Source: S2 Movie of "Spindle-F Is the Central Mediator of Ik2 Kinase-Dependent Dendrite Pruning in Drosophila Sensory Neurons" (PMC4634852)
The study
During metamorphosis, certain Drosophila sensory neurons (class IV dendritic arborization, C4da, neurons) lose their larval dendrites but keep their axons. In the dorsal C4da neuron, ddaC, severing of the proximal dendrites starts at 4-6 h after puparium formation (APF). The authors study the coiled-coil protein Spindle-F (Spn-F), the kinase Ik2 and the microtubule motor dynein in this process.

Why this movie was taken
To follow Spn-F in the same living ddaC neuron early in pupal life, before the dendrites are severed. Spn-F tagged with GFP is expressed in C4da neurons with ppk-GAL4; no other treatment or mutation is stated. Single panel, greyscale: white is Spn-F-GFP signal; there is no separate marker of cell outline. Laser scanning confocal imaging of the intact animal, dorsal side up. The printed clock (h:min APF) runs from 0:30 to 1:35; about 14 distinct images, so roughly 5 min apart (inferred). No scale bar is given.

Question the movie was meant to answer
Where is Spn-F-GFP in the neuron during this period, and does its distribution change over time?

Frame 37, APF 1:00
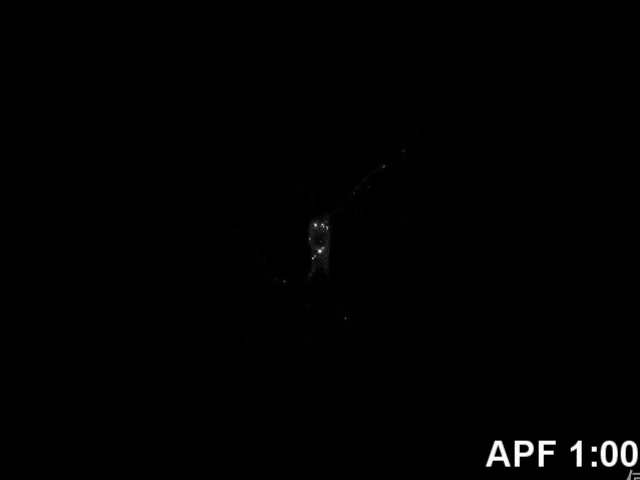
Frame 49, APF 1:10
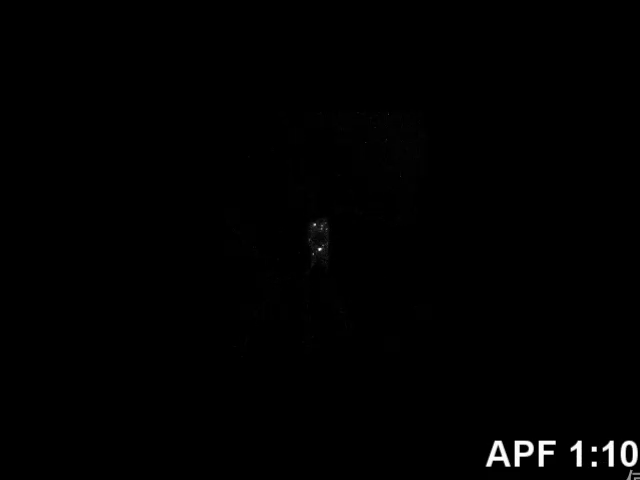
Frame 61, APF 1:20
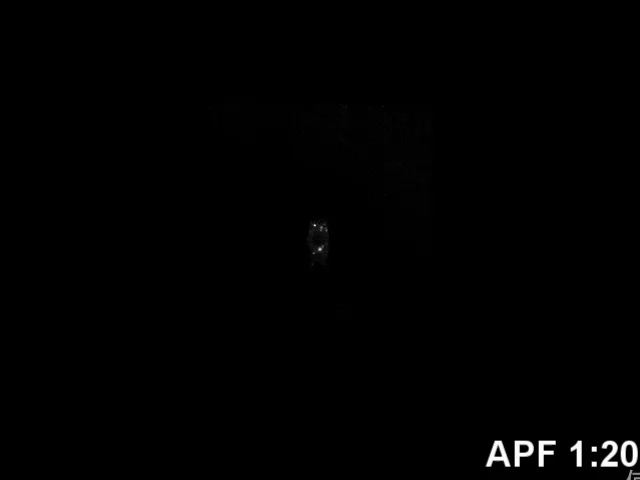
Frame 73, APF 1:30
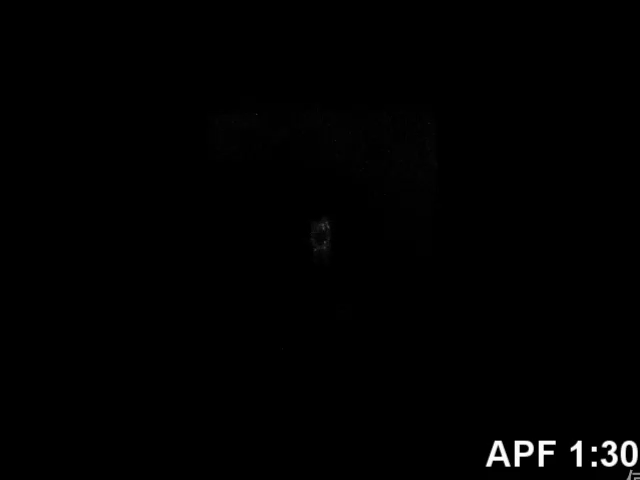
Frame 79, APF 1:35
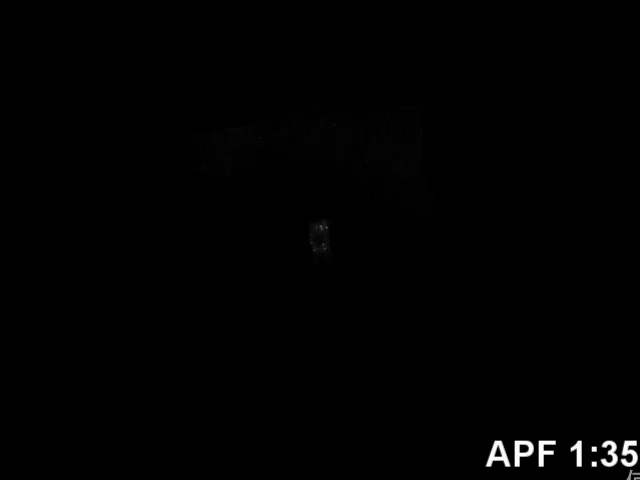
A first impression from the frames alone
Large Spn-F assemblies lose their prominence selectively, well before severing is due. Frames and earlier notes: until about 1:20 the puncta hold a steady share of the soma signal. By 1:30 they have lost about four fifths and the diffuse pool only about a quarter; by 1:35 only small weak puncta and a patchy perinuclear signal remain. Inference: uniform bleaching would keep the share constant, so condensed assemblies may be dissolving into a form that can engage other partners, more than two hours before cutting. An abrupt step with a small soma shift leaves a changed focal level open.

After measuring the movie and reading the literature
Known Spn-F puncta loss, blurred by focus change
Bright clusters of the protein Spindle-F do fade faster than their surroundings in this one neuron about 1.5 hours into pupal life, but the suddenness probably reflects a change of imaging depth, and the fading itself is already the main result of the source paper.

The decisive test, a full-depth stack of the soma with a second colour, cannot be run on this movie. What follows rests on one cell here and one in the companion movie.

Before its dendrites are severed, the ddaC neuron carries Spindle-F in bright puncta. Between 1:20 and 1:30 APF the large puncta do lose prominence in this cell. The brightest peak falls from 125 to 44, and two measures that need no threshold and ignore dimming fall by 41% and 30%, remaining low at 1:35. The reader's 'four fifths' comes close to a fixed-threshold count (74%) that dimming also lowers; an adaptive count gives 48% against 27% for the diffuse pool and rebounds at 1:35. So the selective loss is seen, its size is uncertain, and the claim of a steady share until 1:20 is wrong: prominence jumped up at 1:10.

That earlier jump suggests why the course is abrupt. At 1:10 new tissue enters the picture, and the main dendrite and lower soma dim. Upper-middle and upper-right puncta halve while lower and upper-left ones hold; by 1:30 the pattern has reversed. Puncta fading by position, in opposite groups, fits a tilting or shifting focal level better than dissolution. Blurring the 1:20 image reproduces some of the late measures, though not all with one blur width. Depth change is inferred. Dimming and black clipping are excluded as sole causes by controls.

Puncta loss as such repeats in S1 (1 of 1), where soma position is stable: count falls from 5 to 2 between 0:30 and 2:00, and the threshold-free measures decline. Whether that decline is smooth is mixed. Those two measures fit a line and do not fall at 1:20-1:30; two of three adaptive settings fit a step at 1:25, against my reading. I therefore leave a genuine burst at about 15% as cause of the S2 step.

The biology is the source paper's central result. Its text cites both movies; Fig 3F plots falling puncta number and size in the S1 cell, and Fig 3G a dispersed pool peaking at 1 h in four neurons per genotype. Ik2 knock-down, kinase-dead Ik2, dominant-negative ecdysone receptor and dynein loss leave puncta at 5 h, and phosphorylation lowers self-association. PMC7046344 repeats the loss with Spn-F-mCherry. That assemblies disperse before cutting is thus the authors' own conclusion; that they did so abruptly here is unproved.

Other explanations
1. True burst of dissolution at 1:20-1:30: for - selective loss in 4 of 4 kinds of measure in S2, lasting to 1:35 in the threshold-free ones, and a matching dip in S1 adaptive share; against - opposite groups of puncta fade at different times, focus signs from 1:10, no dip in S1 threshold-free measures. About 15%.
2. Bleaching or uniform dimming alone: against - ratio, top-40 and adaptive measures do not fall under dimming. About 3% as sole cause; probably contributes to overall loss of light.
3. Compression: black clipping raises every share (adaptive 0.314>0.512 with an offset of 6), so it works against the finding; codec smoothing of a dim image, which acts like blur, is untested. About 5%.
4. Puncta moving to dendrites: dendrite signal in S2 does not rise, though that is itself confounded by depth; authors saw no enrichment in proximal dendrites. About 2%.

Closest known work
Nearest: PMC4634852 (opened, source): same neuron, reporter and period; puncta fall in number and size well before severing, with Ik2, ecdysone and dynein requirement. Left as new: only the possible abruptness at 1:20-1:30, in one cell with a depth change. PMC7046344 (opened): Spn-F-mCherry puncta fewer and smaller at 4 h APF; early dispersed rise needs Ik2, not Rab11; different tag, no minute-scale step. PMC4510591 (opened): Spn-F::GFP puncta move along microtubules in S2 cells; some Spn-F aggregation in bristles lacking IKKepsilon; different cells, no pruning. PMC2567969 (search entry only, not opened): Ik2-Spn-F complex in oogenesis.

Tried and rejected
First crop used display coordinates and was empty; corrected. Fixed-threshold share rejected as sole measure: it falls under dimming. Added two threshold-free measures, three adaptive settings, dimming, clipping and blur controls, and step-against-line fits. Withdrawn after these: that the S2 loss fully recovers by 1:35, and that clipping could create it. Adaptive shares scatter (10-minute change SD about 0.03-0.05), so step fits rest on few points. S1 mask area grows 1233>1503, which may inflate diffuse area. In S2 the fixed windows follow a soma shifting about 3 px; unrestricted peaks at 1:30 confirm none above 44. Diffuse Spn-F did not rise in either movie (S1 18>11, S2 22>6), unlike Fig 3G; contrast adjustment, compression and no larval baseline prevent a test. Four searches found no report of an abrupt step.

